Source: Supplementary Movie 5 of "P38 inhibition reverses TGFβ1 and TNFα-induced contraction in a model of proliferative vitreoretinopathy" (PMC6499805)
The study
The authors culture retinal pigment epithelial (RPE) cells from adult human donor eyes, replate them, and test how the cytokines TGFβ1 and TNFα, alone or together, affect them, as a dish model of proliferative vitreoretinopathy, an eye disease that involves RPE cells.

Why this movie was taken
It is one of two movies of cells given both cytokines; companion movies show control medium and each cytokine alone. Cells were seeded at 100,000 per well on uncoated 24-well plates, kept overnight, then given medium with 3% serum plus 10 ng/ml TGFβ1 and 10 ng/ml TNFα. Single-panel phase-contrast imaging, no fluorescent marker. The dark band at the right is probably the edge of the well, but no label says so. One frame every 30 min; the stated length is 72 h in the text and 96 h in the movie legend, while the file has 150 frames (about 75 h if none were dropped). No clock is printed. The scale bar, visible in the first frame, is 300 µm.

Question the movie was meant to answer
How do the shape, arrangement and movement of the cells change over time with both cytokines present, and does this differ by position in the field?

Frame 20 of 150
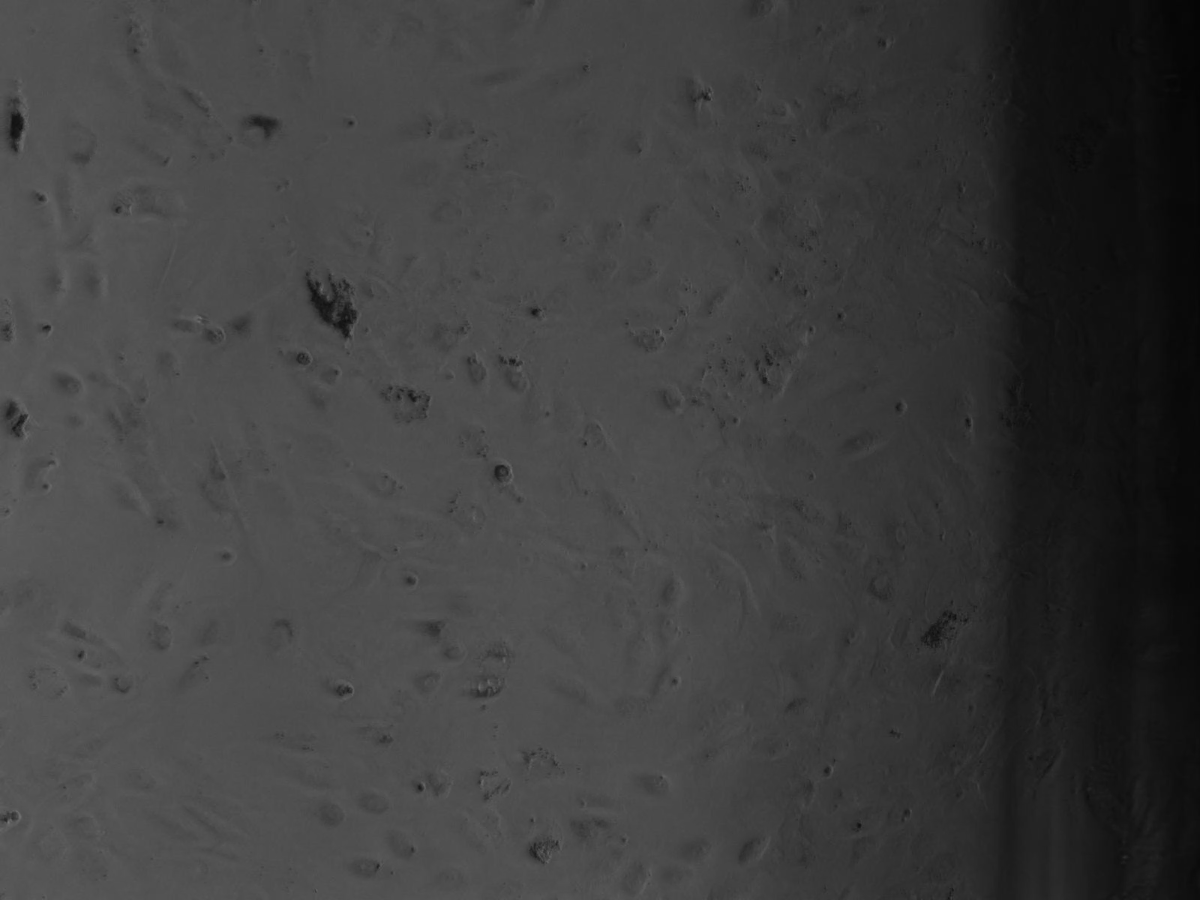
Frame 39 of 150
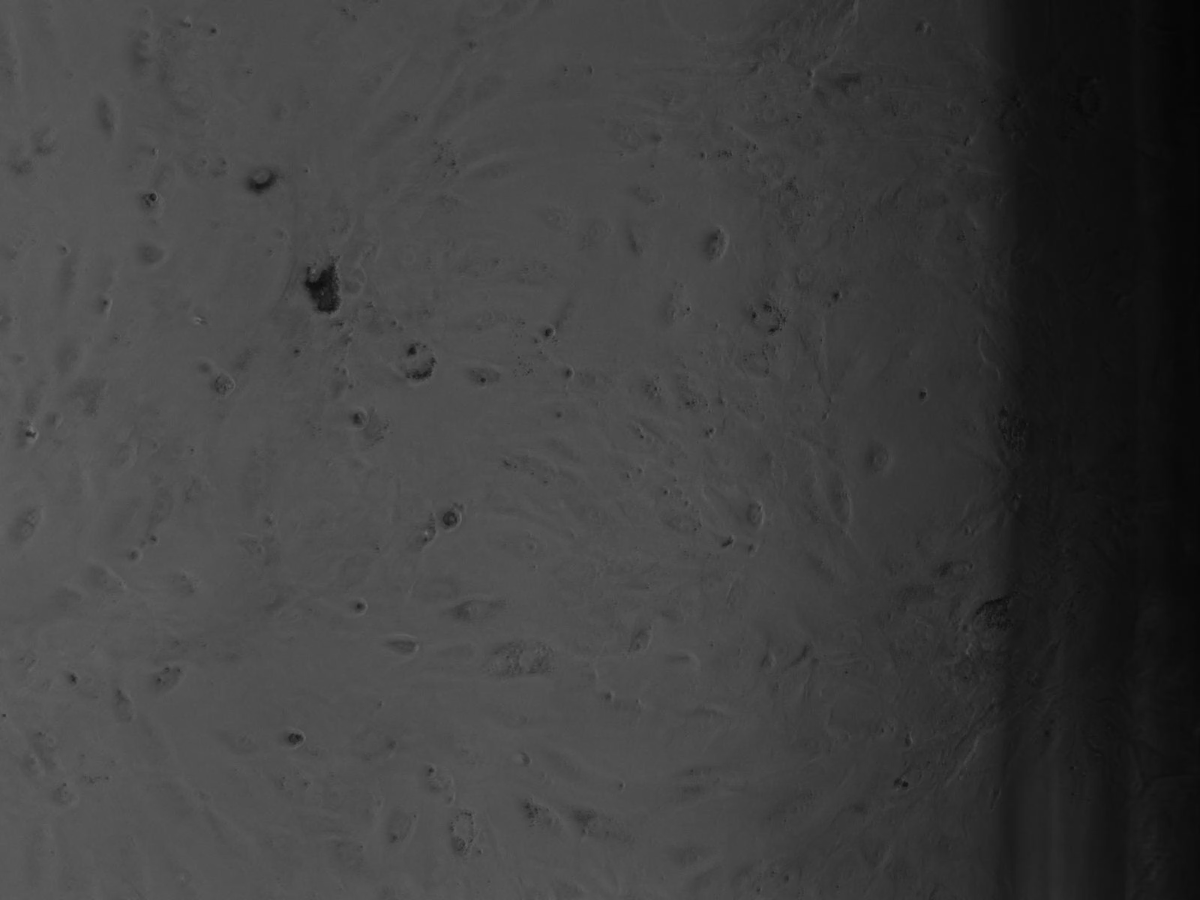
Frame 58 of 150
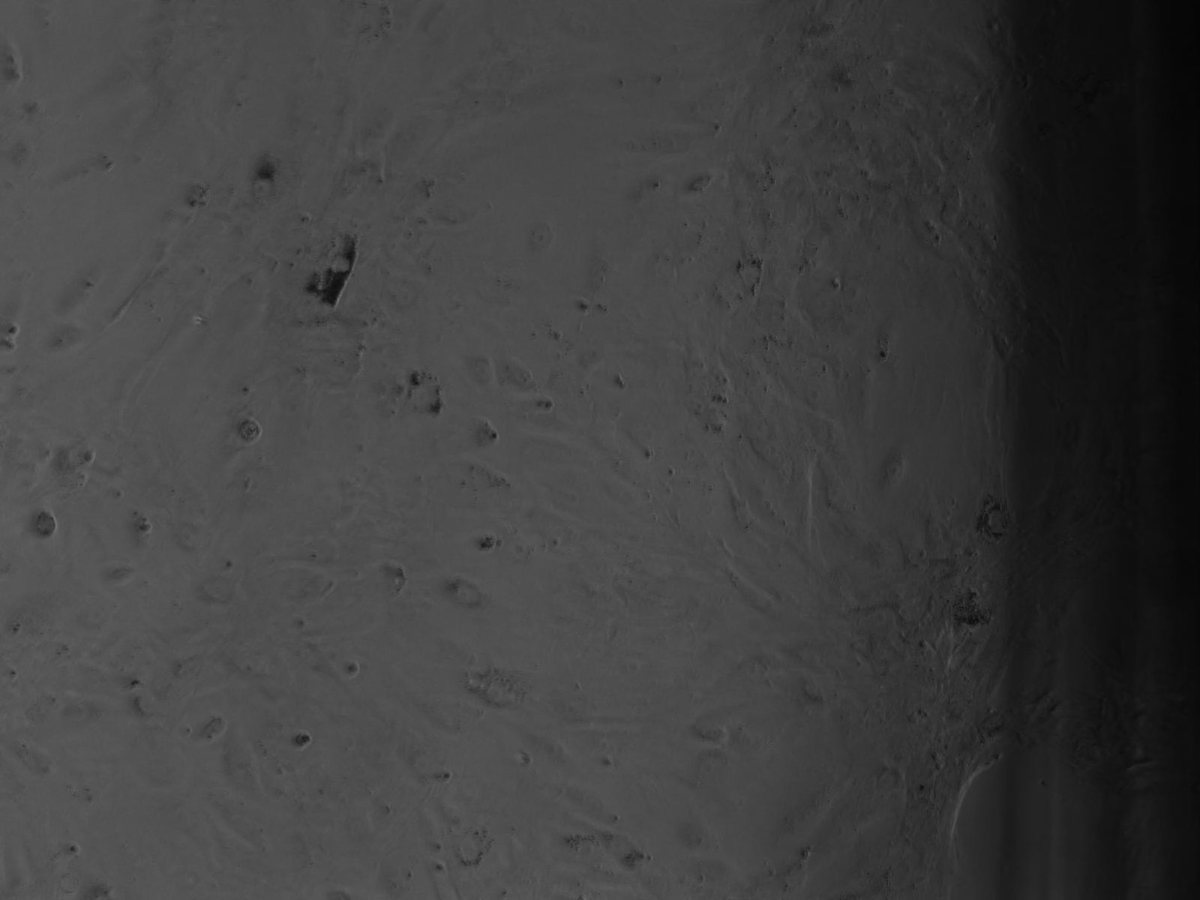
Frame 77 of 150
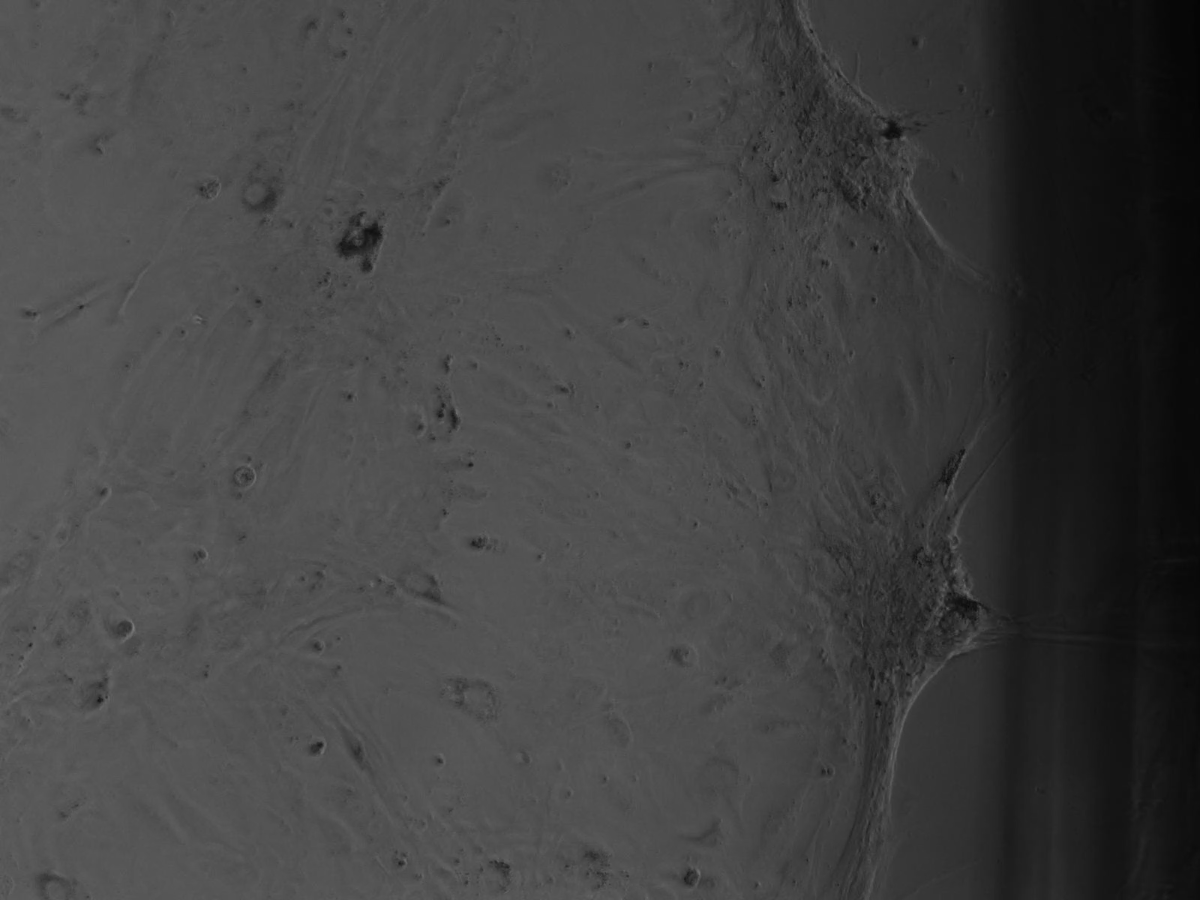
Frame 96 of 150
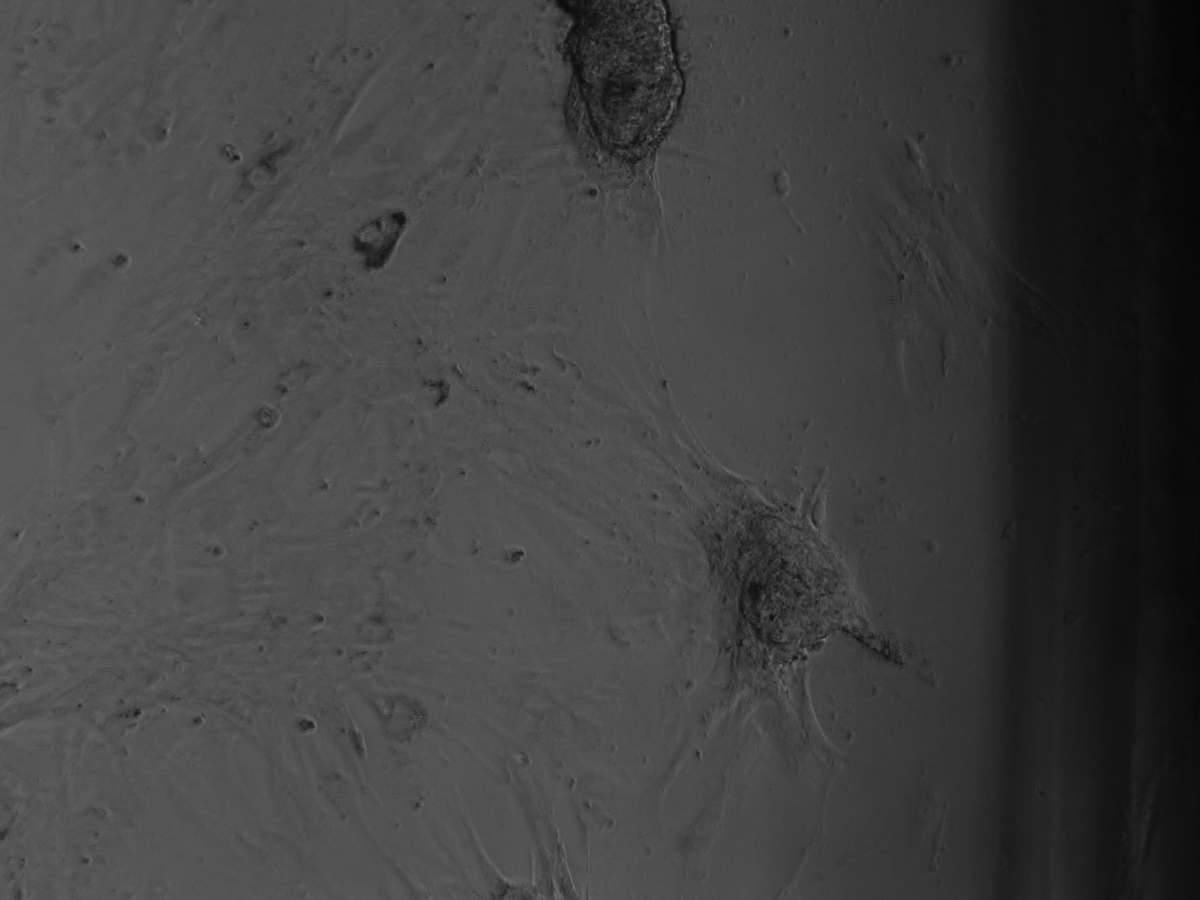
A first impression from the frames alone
Pigmented cells sit at the last edge anchors of both clusters, one of them about a day before a cluster exists there. Seen: from about frame 5 a dark, granular cell or small group keeps nearly the same place at the edge, within roughly 80 µm, to frame 77. The lower cluster condenses next to it, and the cluster's edge-side point ends on it (72-85). The upper cluster's edge-side point also ends on a dark body (64-81). The notes describe anchors but not this match. Established: cultured adult RPE cells vary in pigment load and adhesion. Inference: strongly pigmented or older, less motile cells may be firm anchors that decide where the retreating margin catches and where cells gather. Alternatively, they are only visible passengers drawn to the tip. The long stay before clustering favours an anchor at the lower site; the upper case is weaker because its dark body is clear only once the margin opens.

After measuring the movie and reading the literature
Dark cells at the tips of tearing clusters
Where a sheet of cultured eye pigment cells tears from what is probably the dish edge, a dark, granule-filled cell sits at the tip of 2 of 2 clusters and had been near that edge long before, but pale cables reach further out than both dark cells, and nothing measured shows that dark cells decide where clusters form.

The causal question, whether a dark cell makes a margin catch, cannot be tested in these movies: no cell was removed, no adhesion stained, and only two edge tips are in view. The two tests that could be run, stillness and whether other dark cells mark clusters, came out against it.

Retinal pigment cells given both cytokines contract, tear from the probable well edge and gather into clusters. The first reader saw a dark, granular cell at the edge-side point of both. That is confirmed for 2 of 2 edge clusters in one movie. The lower cell is visible from frame 1 and stays within 61 µm of its mean position in frames 5-77. The upper one is a faint body in the dark band from the start, whose pigment streams inward at frames 61-64; its identity is likely, not certain.

The anchor reading is not supported. At 2 of 2 tips, pale cables run outward past the dark body. The lower cell is not stiller than 300 random points of the same strip: percentile 97 for step, 46 for net shift, 61 for spread. The upper cluster first condenses about 185 µm from the pigment. The darkest clump in the field starts no cluster. In Movie 6, 3 of 4 heavily dark cells or groups mark no cluster, and one lies in a cluster at a retreating margin.

Some results go the other way. The lower cell's net motion differs from its neighbours' in y (correlation 0.41), so it is not simply carried. It is near the later tip for about 36 h. A double match within 20 px would be 1.6% by chance with three dark rim bodies, though up to 18% under looser choices, all made after the fact. A dark cell may therefore help to hold a tip along with pale ones.

I favour visible passengers at the rim (about 65%, inference) over site-setting anchors (about 12%). A third reading, late release, has 4 of 7 dark cells or groups left on the dish, but pale cells are left too and were not counted, so it stays at about 12%.

The paper reports faster edge clusters and cells ripped off the plate; the text read, Figs 1, 2, 5 and 6 and Supplementary Fig 1 show nothing of dark cells or anchors. The two further papers opened by keyword share the model, not the finding. Not found in print, but from two tips in one movie.

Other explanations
1. Dark cells are anchors that decide where the margin catches (first reader): about 12%. For: A near the site for 36 h; 2 of 2 tips dark; A not simply carried. Against: pale cables further out at 2 of 2 tips; A not unusually still; upper condensation starts 185 µm away; 3 of 4 dark cells in Movie 6 and the darkest clump here mark no cluster. A dark cell could still help to hold a tip together with pale cells; that is not excluded.
2. Dark cells do not choose the site but let go late: about 12%. For: left on the dish in 1 of 3 dark bodies followed in Movie 5 (A) and 3 of 4 in Movie 6, 4 of 7 in all. Against: the upper body (followed only to frame 86) and the clump go with clusters; pale cells are left too and were not counted, so no rate can be compared.
3. None of these, or chance alone with no passive gathering: about 11%.
Identity error: small for A (continuous); perhaps 20% for the upper body before frame 60. Artefact of drift or repeated frames: not supported.

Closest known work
Nearest opened: PMC6499805 (source). Same movie; edge clusters and ripping reported. Left as new: 2 of 2 edge tips carry a dark body present earlier, with pale cables beyond it; one movie only.
PMC5515442 (opened by keyword): TNFα + TGFβ2 makes ARPE-19 cells pile into aggregates. Same kind of model; no hit on edges, anchors or pigment.
PMC10136838 (opened by keyword): both cytokines on stem-cell RPE; says that RPE cells lose adhesion and pigmentation during EMT. Same model; in the passages read no link from a cell's pigment to where a sheet is held.
Search results only: PMC12798965 (both cytokines, ARPE-19), PMC12447320 (subpopulations of adult human RPE), PMC13274700 (contraction of detached fibroblast sheets).

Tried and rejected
Firm, still anchor: A is within or above the range of random rim points on all four measures. Dark body as the outermost tether: pale cables go beyond it, 2 of 2. Darkest cells as cluster starters: not the clump in Movie 5, nor 3 of 4 in Movie 6. Earlier wording that A simply follows its neighbours: narrowed, because its y-motion differs. Upper-body track: too weak for speed. Chance figures: post hoc only. Pale cells left behind: seen, not counted.

